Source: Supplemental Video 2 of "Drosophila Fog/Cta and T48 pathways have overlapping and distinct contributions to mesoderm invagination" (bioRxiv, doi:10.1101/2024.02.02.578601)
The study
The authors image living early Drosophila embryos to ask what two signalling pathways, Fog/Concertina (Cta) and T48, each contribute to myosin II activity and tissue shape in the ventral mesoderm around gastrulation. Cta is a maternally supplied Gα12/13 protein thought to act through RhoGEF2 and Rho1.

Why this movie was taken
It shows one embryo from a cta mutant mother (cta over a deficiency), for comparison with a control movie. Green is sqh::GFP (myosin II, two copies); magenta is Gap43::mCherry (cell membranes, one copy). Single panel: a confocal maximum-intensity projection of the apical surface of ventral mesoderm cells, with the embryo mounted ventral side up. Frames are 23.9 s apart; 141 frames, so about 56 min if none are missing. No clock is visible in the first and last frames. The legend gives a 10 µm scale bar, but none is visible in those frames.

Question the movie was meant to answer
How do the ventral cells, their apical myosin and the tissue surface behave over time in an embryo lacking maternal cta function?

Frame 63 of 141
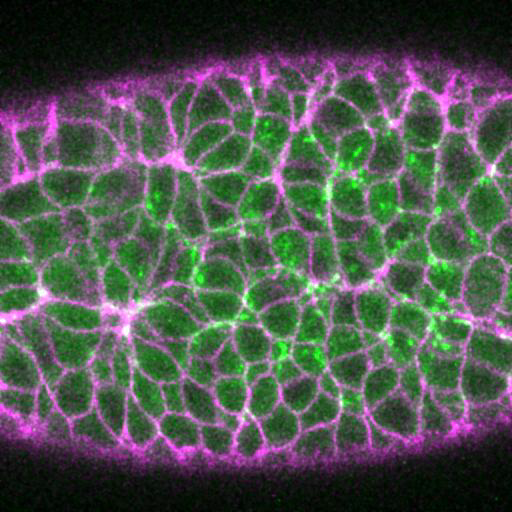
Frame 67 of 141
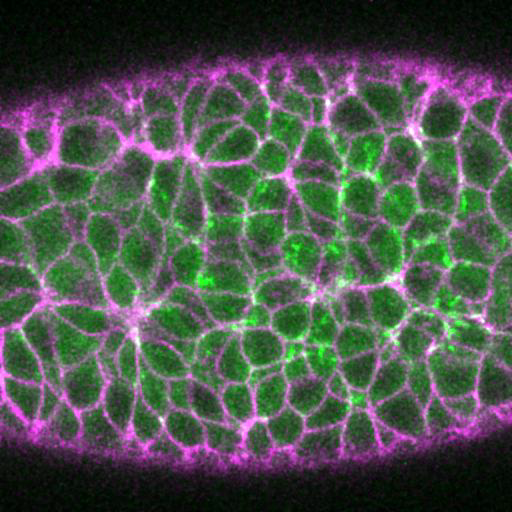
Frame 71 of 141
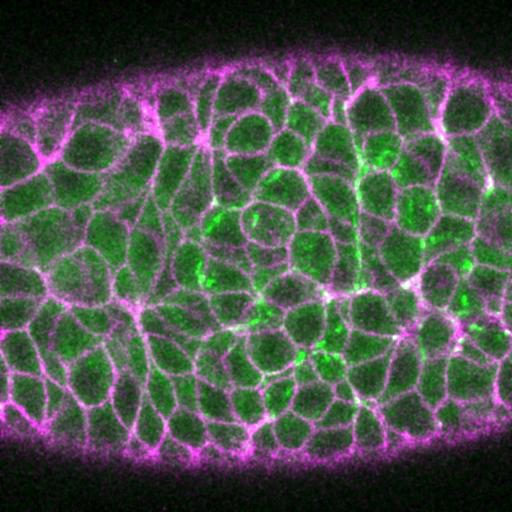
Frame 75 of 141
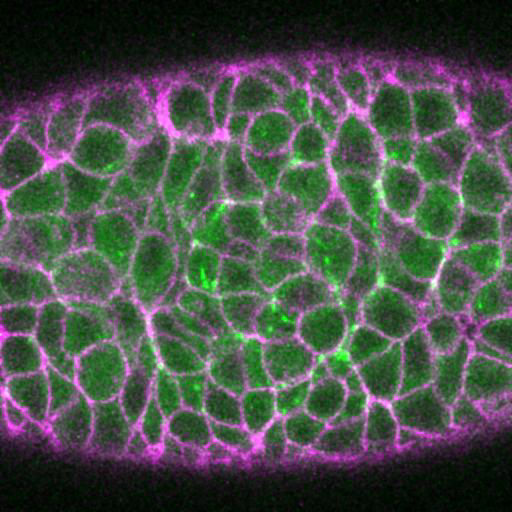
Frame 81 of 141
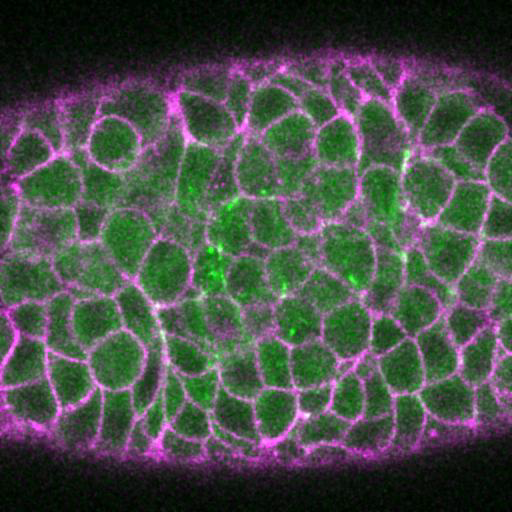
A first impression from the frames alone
Rounded cells with even cytoplasmic myosin appear well before cytokinetic rings, suggesting that mitotic entry coincides with loosening of creases. Seen: broad apices round up, lose medial foci and take on a more uniform sqh::GFP interior during the time that knots and cables loosen; rings appear from about 82. Established: mitotic entry precedes cytokinesis and can disrupt mesoderm apical contractility. Inference: the time window for slow, weak contraction may be closed by the cell-cycle clock. The causal order is unproved, because decline starts around 60 and the contractile programme may simply run out.

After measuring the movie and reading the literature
Rounded cells are dividing cells, already reported
In one fly embryo lacking maternal cta, ventral cells round up and appear to break down their nuclear envelopes about four minutes before dividing, while contractile myosin fades over an overlapping and mostly earlier period; the paper already reports that these divisions go with myosin loss and unfolding, and this movie cannot show which causes which.

Two limits come first. The test of cause, delaying mitosis in cta embryos, cannot be run on a movie. The test that can be run, whether each cell loses its myosin at its own mitotic entry, came out null.

A normal mesoderm folds inside before it divides. In this embryo from a cta mutant mother it stays at the surface, so its divisions are visible. The first reader saw rounded cells with even green interiors while creases loosened, and suggested that the cell cycle ends the time window for contraction.

The cells are real. Earlier, sqh::GFP is excluded from a dark nucleus; that nucleus then fills abruptly, and a cytokinetic ring follows about 4 min later (9-11 frames in the three cells I matched). The even interior is best read as nuclear envelope breakdown (NEBD), though no nuclear marker confirms it. I called it in 26 of 51 tracked cells, between frames 72 and 93. At 63-70 most middle-zone nuclei are still dark by eye, so the stated window begins too early.

Tissue myosin peaks near frame 57 and halves by about 77. Two anterior knots shrink between about 54 and 66. Loosening therefore starts before the NEBD calls. In single cells the picture is less clear. The first halving of foci precedes NEBD in 15 of 16 cells, but by a stricter rule, the last frame above a quarter of peak, only 10 of 16 do, and 7 of 16 kept some foci to within a frame of NEBD. The two times are uncorrelated (rho 0.24, p=0.38), and the lag is what shuffled cells give (14.0 vs 14.1 frames). A small extra drop in foci at NEBD (p=0.045) and in elongation before it (p=0.04) are two of 12 uncorrected tests; area showed nothing. With imperfect tracking and 16 cells, a real coupling could be missed.

So this embryo shows overlap in time, with decline beginning first. It does not show that mitosis opens the creases, nor that it does not: prophase changes are invisible here, and projection depth is unknown.

The idea is already in print. The source paper says domain 10 divisions in severe cta mutants depleted apical myosin and reversed furrowing, citing this video and Ko et al. 2020, and plots division times in Figure 1F. Figures 2, 4 and 5 cover earlier stages. A review I opened gives the principle from tribbles and fruhstart genetics. The mild cta movie looks similar by eye; the control cannot test it.

What remains as new is only NEBD timing from nuclear exclusion, in one embryo, and Ko et al., which I could not open, may already have it.

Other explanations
1) The weak contractile programme ends, or creases recoil, independently, with both events merely close in time. For: decline starts at about 57-61, knots shrink before NEBD, no per-cell coupling. Against: published genetics; a weak uncorrected extra drop at NEBD; the null result has low power (n=16, tracking imperfect). About 30%. 2) Depth artefact: foci leave a limited projected slab as the surface relaxes. For: nuclei are visible in the projection. Against: rings, cables and one foci patch stay bright to 84+. About 10% as main cause. 3) Bleaching: mean green falls about 14% from frame 53 to 89, and bright structures reappear after 93. Under 3%.

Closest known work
Nearest opened: the source preprint 10.1101/2024.02.02.578601, same genotype, same video, same conclusion; it lacks NEBD alignment, which is all that is left as new. PMC7054018 (opened at the relevant passage): review saying tribbles and fruhstart repress divisions that would otherwise disrupt invagination; same principle, no cta timing. Ko et al. 2020: cited by the source for this phenomenon, not found in checks and not opened; from memory it shows mitotic entry reverses apical contractility and may already contain the single-cell timing. PMC3763371 and PMC4359025: abstracts only; Ect2/Pbl remodels cortical actomyosin at mitotic entry, in one case from prophase; other cell systems.

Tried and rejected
A check gave no output. Automatic NEBD detection on segmentation tracks was contaminated by track loss and edge shading. Centre-minus-annulus contrast failed when windows were off centre. Segment circularity and area did not show rounding convincingly. Same-frame comparison of cells before and after NEBD favoured more foci before NEBD (frame 82: 0.060, n=6, vs 0.004, n=10), but vanished by frames 84-85 and uses few, repeated cells. NEBD-aligned foci average lay within the shuffled range at nearly every offset. Nuclear-score changes at NEBD are circular. My first-draft claim that foci are lost 4-7 min before NEBD in each cell was withdrawn after a check.

